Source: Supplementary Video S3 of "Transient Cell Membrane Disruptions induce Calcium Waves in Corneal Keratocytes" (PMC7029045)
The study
The authors use a multiphoton laser to make a small, transient plasma membrane disruption in one corneal stromal cell (keratocyte), in human or mouse cultures or in human corneal tissue, and record calcium in that cell and its neighbours under different media and drugs.

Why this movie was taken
It belongs to the set testing calcium sources in cultured primary human corneal stromal cells. These cells are in calcium-free medium (K-SFM) with thapsigargin (1 µM, added 1 h before), which inhibits the pump that loads calcium into the endoplasmic reticulum. Green is the calcium indicator dye Cal-520-AM, brighter when calcium rises. The red circle marks the laser target on the source cell (9 µm region, single 820 nm pulse at full power). Single panel, 20x objective, one scan per second, 50 scans (about 50 s). The frame of the pulse is not stated; no clock or scale bar is visible in the two frames seen.

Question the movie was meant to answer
With no added extracellular calcium and the store pump inhibited, does calcium signal change in the targeted cell or its neighbours after the wound, and if so where and when?

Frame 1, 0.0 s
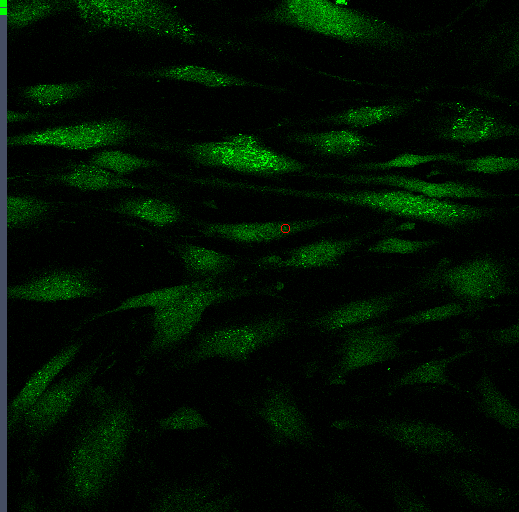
These are cultured human corneal stromal cells, the spindle-shaped cells that maintain the cornea's collagen matrix, here lying roughly parallel and close enough for processes to overlap or touch. Normally they hold cytosolic calcium near 100 nM, against millimolar calcium outside and a large store in the endoplasmic reticulum (ER), which the SERCA pump keeps filled. A membrane tear usually lets outside calcium rush in, which triggers resealing. ATP escaping the cell, or messengers crossing gap junctions, can then make neighbours release their own stores.

Both sources are cut back here: the medium has no added calcium, and an hour of thapsigargin should have let the ER leak largely empty. A rise after the pulse would point to residual calcium or another compartment, such as mitochondria or lysosomes; no rise would suggest that the response needs the blocked sources.

The cells look to be at rest: the source cell, targeted where its body narrows into a process, shows dim Cal-520 that is graded rather than even, about twice as bright over its thicker middle, where the nucleus probably lies, as toward its ends. It has no hot spot at the target, and no halo of bright neighbours surrounds it. A few cells are brighter and speckled, probably from uneven loading or dye trapped in organelles; with a single-wavelength dye, brightness between cells cannot be read as calcium level.

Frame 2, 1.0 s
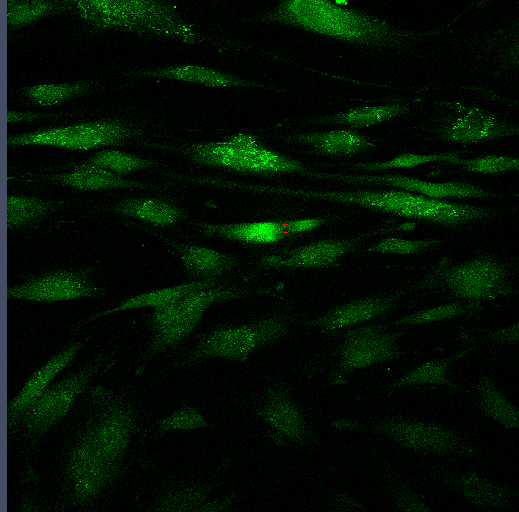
The wounded cell's cytosolic calcium has risen within a single one-second scan, so the pulse must have landed in this interval. Cal-520 brightens on both sides of the target, most strongly in the adjacent cell body, and fades toward the far end, as expected if calcium is released or enters around the wound and spreads outward.

With no added calcium and SERCA blocked, this shows that some source survives. Candidates are trace calcium in the medium (even micromolar levels exceed resting cytosol), incompletely emptied ER, or mitochondria and lysosomes ruptured by the laser; this frame cannot separate them.

The target itself stays dim between the two bright regions. Probably the pulse bleached the dye there, or dye leaked out or was displaced, so the gap need not mean low calcium. It also argues against laser-induced autofluorescence as the signal.

No neighbour has brightened, even the closest ones, so the response is so far confined to the source cell.

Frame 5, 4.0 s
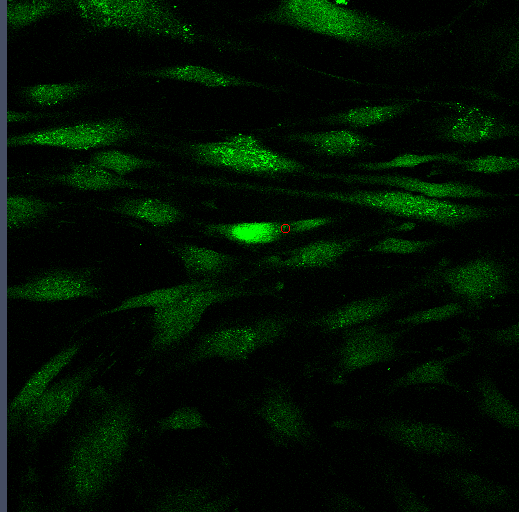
The wounded cell's calcium rise is still building in its body, and in the process across the wound it is travelling outward. Within the body, peak Cal-520 signal has shifted away from the wound, filling a compact oval by 4 s as the wound-facing edge fades. In the process, the stretch beside the wound has lost about 40% of its 1 s brightness while the part farther out has doubled, so calcium is spreading away from the wound in both directions. Taking the circle as 9 µm, the peak in the body moved very roughly 15–20 µm in 3 s, slow enough for buffered calcium diffusion without a regenerative wave. The oval is probably the nucleus, where calcium enters through nuclear pores and dye often reports more brightly.

Fading near the wound could mean that calcium is moving outward faster than it is supplied, that plasma membrane pumps are exporting it (SERCA is blocked), or that dye is leaking out. The target is no brighter than before the pulse although both flanks exceed it, and mobile dye should largely refill a simple bleached spot within seconds, so dye loss or local damage is more likely. A very faint haze in the cell-free gap, strongest beside the target, fits dye escaping through the tear, though an out-of-focus part of the cell could also produce it.

No neighbour has responded, so there is no sign of intercellular spread yet.

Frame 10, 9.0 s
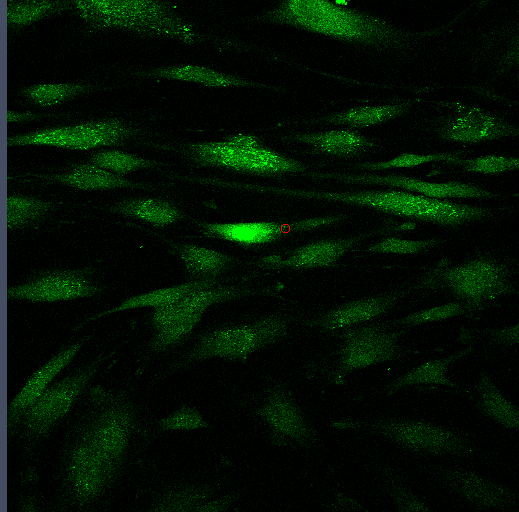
The wounded cell's calcium signal is now redistributing rather than growing: it has spread into the body's far end while draining from the side nearest the wound. Cal-520 brightens in the cytoplasm beyond the oval and fades toward the target. The oval itself is sharper-edged and brightest, which strengthens its reading as the nucleus. It probably holds its signal because calcium must leave through nuclear pores before membrane pumps can export it, but its display is saturated, so a small rise or fall would be hidden.

The process across the wound is dimming, first beside the wound and later toward its tip. The stretch beside the wound is back to its pre-pulse level, while the middle and tip, though past their peak, are still two to three times brighter than before the pulse. The process's high surface-to-volume ratio would favour fast export, though dye leaking through an unsealed tear would look the same. The target has now fallen below its starting brightness.

Neighbours remain unchanged about 8 s after the wound. This silence is not yet informative: in the authors' companion recording in the same medium without thapsigargin, two neighbours respond, but their rise is only beginning at about this time or later.

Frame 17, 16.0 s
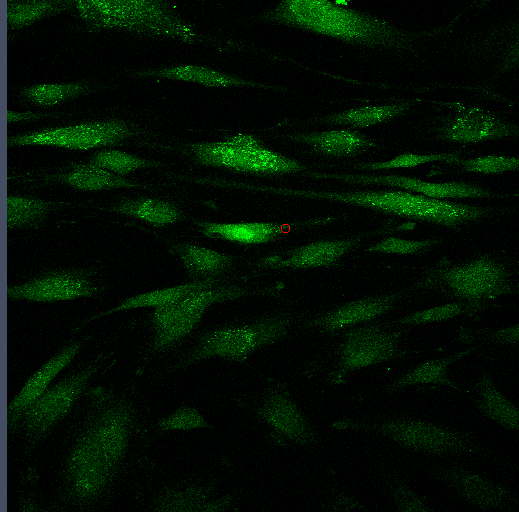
The wounded cell is now in its decline phase: Cal-520 signal falls steadily from 9 to 16 s with no second rise, so whatever supplied the calcium is no longer keeping up with its removal. The presumed nucleus largely drops out of display saturation and its edge blurs into the surrounding cytoplasm, while the far end rises slightly until about 12 s and then turns down. That fits calcium draining from nucleus to cytoplasm and evening out along the cell.

With SERCA blocked, the likely clearance routes are plasma membrane pumps, sodium–calcium exchange and mitochondrial uptake. In the process beyond the target more than clearance to rest is needed, because the stretch beside the wound is now less than half as bright as before the pulse. It has probably lost soluble dye, or an open tear has let its calcium fall below rest toward that of the calcium-poor medium. The wound-facing end of the body also stays dimmer than the rest. The body as a whole still outshines most neighbours, so it keeps a good share of its dye; any leak there is slow or partial, but this does not prove resealing.

No neighbour has responded about 15 s after the wound. In the companion recording without thapsigargin, one neighbour was near its peak by this time and another had yet to rise, so a delayed response cannot be excluded yet.

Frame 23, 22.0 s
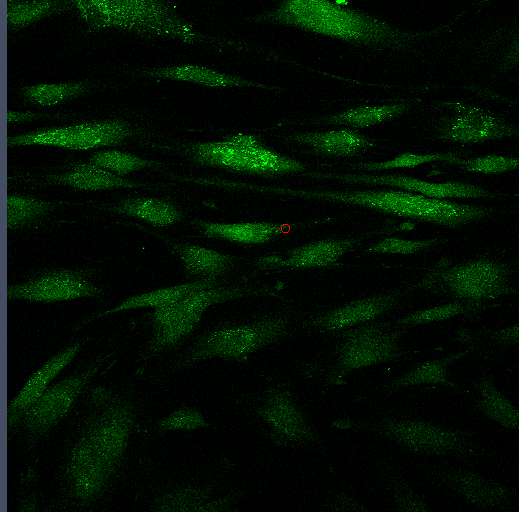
The wounded cell keeps clearing its calcium signal, and now every part of it is falling. Between 16 and 22 s Cal-520 drops by about 40% over the presumed nucleus, 30% in the far end and 25% in the wound-facing cytoplasm. The nucleus, with the largest excess, falls fastest but is still about twice as bright as the wound-facing cytoplasm. This fits nuclear calcium still draining through the pores into cytoplasm that is itself being cleared. The differences are modest, and organelle-held dye would slow the fall in cytoplasm, so dye loss could contribute too.

The decline is smooth, the body's signal halving about every 11 s, with no second peak or oscillation. Repeated spikes in other cells generally need an ER that SERCA can refill, so a single transient fits the drug block, though a wound alone can also give a single transient.

Across the wound, the process shows only a few faint specks, perhaps dye held in organelles. Beside the wound it is about a third as bright as before the pulse, so it has probably lost soluble dye, or its calcium has fallen below rest.

Neighbours remain unchanged about 21 s after the wound, so the response is still confined to the source cell.

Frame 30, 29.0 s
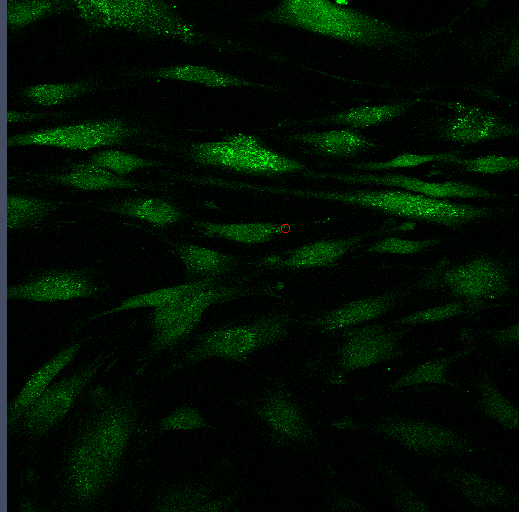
The wounded cell's signal has come back to its pre-pulse level overall but is still falling at the same pace. Cal-520 over the presumed nucleus nearly halves between 22 and 29 s without levelling off and is now below its starting brightness, while the far end remains slightly above its own. The nucleus is about 1.5 times as bright as the wound-facing cytoplasm, close to the contrast before the pulse. Pumps and exchangers remove calcium in proportion to what remains above rest, so recovery by plasma membrane export, with some mitochondrial uptake, should slow near the resting level. The absence of slowing suggests that dye loss, or calcium dropping below rest, may be adding to clearance.

Recovery alone does not show that the tear has resealed, because calcium-free medium offers little calcium to re-enter. The body's remaining signal shows that it still holds dye, but some of that may be trapped in organelles, so it does not exclude a persistent opening. Small specks beside the target and along the far process stay in place, fitting dye trapped in organelles.

No neighbour has brightened about 28 s after the wound, and the source cell shows no second rise.

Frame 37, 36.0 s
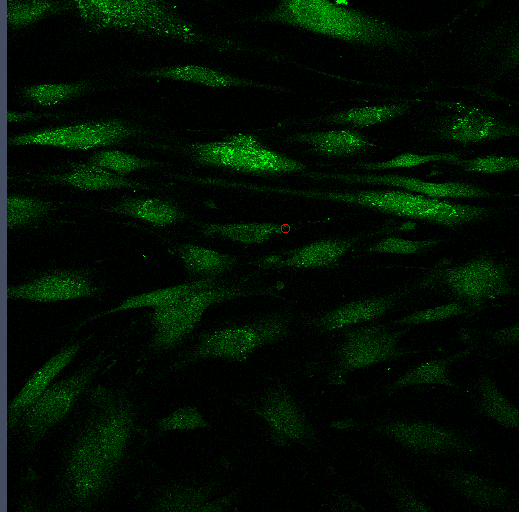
The wounded cell's Cal-520 signal has sunk below its starting level, so this is no longer simply calcium returning to rest. From 29 to 36 s it falls by about a third over the presumed nucleus and the far end but by less than a fifth in the wound-facing cytoplasm. The nucleus, clearly the brightest part before the pulse, now has half its starting brightness and barely stands out from the cytoplasm beside it. A grainy texture is emerging toward the wound, probably dye held in organelles.

Neighbours keep their brightness under the same scanning, so general bleaching or focus drift is unlikely. Slow loss of soluble dye through the wound would produce this uneven fall, because the nucleus holds little organelle-trapped dye. Calcium draining below its resting level into the calcium-poor medium could also contribute, and either would imply that the tear is not fully sealed.

The source cell shows no second rise, and no neighbour has responded about 35 s after the wound. In the companion recording in the same medium without thapsigargin, two neighbours had both peaked before this time, so the silence here now fits a missing store-dependent relay, although these are single recordings.

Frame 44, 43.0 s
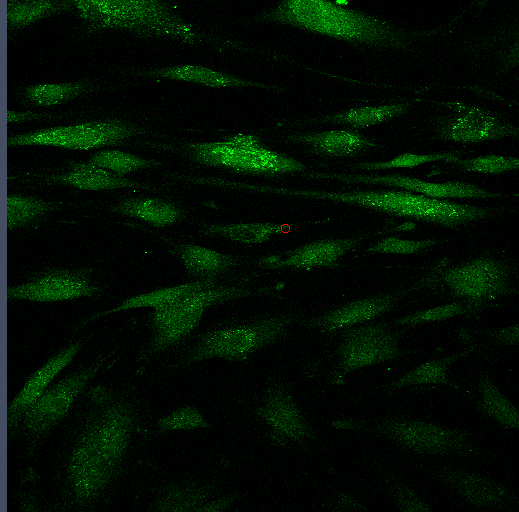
The wounded cell's soluble signal keeps falling, and its nucleus is now dimmer than the cytoplasm on its wound side, reversing the contrast seen before the pulse. Between 36 and 43 s, Cal-520 fades over the presumed nucleus and the far end but hardly changes in the wound-facing cytoplasm, leaving a grainy rim that is strongest between the nucleus and the wound.

The nucleus should contain mostly freely diffusing dye, so its dimming means less calcium, less dye, or both. The grainy remainder is probably dye in organelles such as mitochondria or ER, unmasked as the soluble signal falls; mitochondria that took up calcium could add to it. Because the nucleus was the brightest part of the body before the pulse, calcium returning to rest cannot explain a dark nucleus by itself. Slow loss of soluble dye through an incompletely sealed wound is plausible, as is calcium falling below rest, and one dye cannot separate the two.

Neighbours hold steady about 42 s after the wound, so the response remains confined to the source cell.

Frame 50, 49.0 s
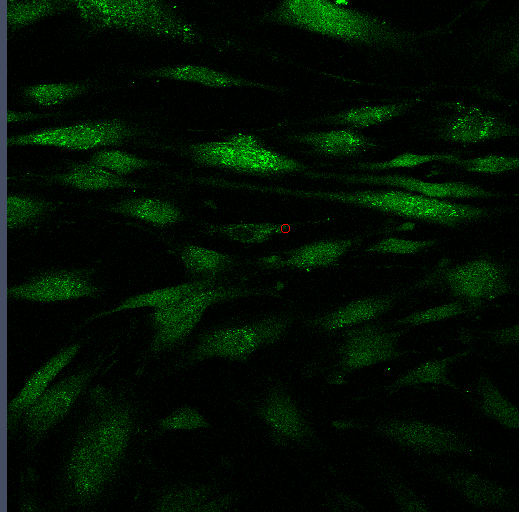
The wounded cell is near the end of its soluble signal. From 43 to 49 s Cal-520 fades only slightly further, most clearly over the nucleus, now a dark oval at about 30% of its pre-pulse brightness, ringed by grainy cytoplasm that is brightest toward the wound. The nucleus was the brightest region before the pulse, so the cell has not simply returned to its starting state. Slow loss of soluble dye, leaving organelle-held dye behind, probably contributes alongside calcium clearance. In the companion recording without thapsigargin the wounded cell also ends with a dark nucleus, so this outcome does not need the drug. Resealing remains undetermined.

Neighbours, including the nearest, stay steady about 48 s after the wound. Under these conditions, then, the source cell produces one transient that starts around the wound, fills the body and nucleus, and decays, with no visible spread to other cells. Some calcium source for the wounded cell survives the double block. In that same companion, with no added calcium but SERCA working, two neighbours do respond, so signalling between these cells probably relies on filled ER stores more than on outside calcium. Mechanically stimulated astrocytes behave likewise: thapsigargin abolishes the spread but not the rise in the stimulated cell, and calcium-free medium does not stop propagation (PMC5640625).

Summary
Corneal stromal cells keep cytosolic calcium low by pumping it out of the cell or into the ER. Here the medium has no added calcium and thapsigargin blocks ER refilling, yet the wounded cell still produces one calcium transient. At 0 s the cell is dim and brightest over its presumed nucleus. By 1 s Cal-520 has brightened on both sides of the target, so calcium was probably released or entered around the wound. It then spreads away from the wound both ways: by 4 s the peak lies over the presumed nucleus and the far part of the process is still brightening, and by 9 s signal has reached the body's far end. After about 9 s the body's signal falls smoothly, halving about every 11 s, without a second rise. Plasma membrane export and mitochondrial uptake are likely routes, since SERCA is blocked. The body passes its starting brightness near 30 s and keeps fading, leaving a dark nucleus ringed by grainy cytoplasm at 49 s. Calcium clearance and loss of soluble dye probably both contribute. Neighbours stay steady throughout.

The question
The targeted cell's calcium signal does change; its neighbours' does not, visibly. The movie answers where and when clearly: the rise appears between 0 and 1 s beside the wound, fills much of the body by 4 s and declines after 9 s, while no neighbour brightens in any frame through 49 s. What this means is answered partly, with help from companion recordings. In the same medium without thapsigargin, two neighbours respond, at about 13 and 25 s, so missing outside calcium alone does not silence neighbours; emptied stores are the likelier cause, as in mechanically stimulated astrocytes (PMC5640625). With the calcium chelator BAPTA-AM the targeted cell does not brighten, which supports a true calcium signal here. In mouse cells with thapsigargin an adjacent cell does brighten, so the block may not be complete in every culture. The wounded cell's own source remains open: trace external calcium, residual ER calcium and other organelles cannot be separated. Each condition was seen in one recording, and neighbour changes under about 10% could be missed.

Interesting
1. The wounded cell ends dimmer than it began, especially over the nucleus (about 30% of its starting level at 49 s), while neighbours hold steady. A faint haze beside the target in the first seconds also fits dye escaping through the tear. An incompletely sealed wound could explain both, as resealing normally needs calcium, but calcium falling below rest in calcium-poor medium would also dim the cell. The dark nucleus also appears without thapsigargin, so it does not need the drug. Moderately sure of dye loss; unsure about failed resealing. Test: load a calcium-insensitive dye as well, add an impermeant dye at set times after the pulse, and repeat with calcium restored.

2. The presumed nucleus peaks late and outlasts the wound-facing cytoplasm (4–22 s). Nuclear pores may delay calcium exit, or Cal-520 may report more brightly there, as it was already brighter before the pulse; a calcium-driven change in gene expression is speculative. Fairly sure of the pattern, less of its cause. Test: a nuclear stain plus nuclear and cytosolic ratiometric sensors.

3. The process beyond the target brightens outward to its tip by about 5 s, then falls below its starting level beside the wound by 16 s. The target keeps its starting brightness for about 4 s, then fades. The wound may have isolated that process or let its dye drain. Low confidence. Test: photobleach the process and look for refilling from the body, with a membrane marker to show continuity.

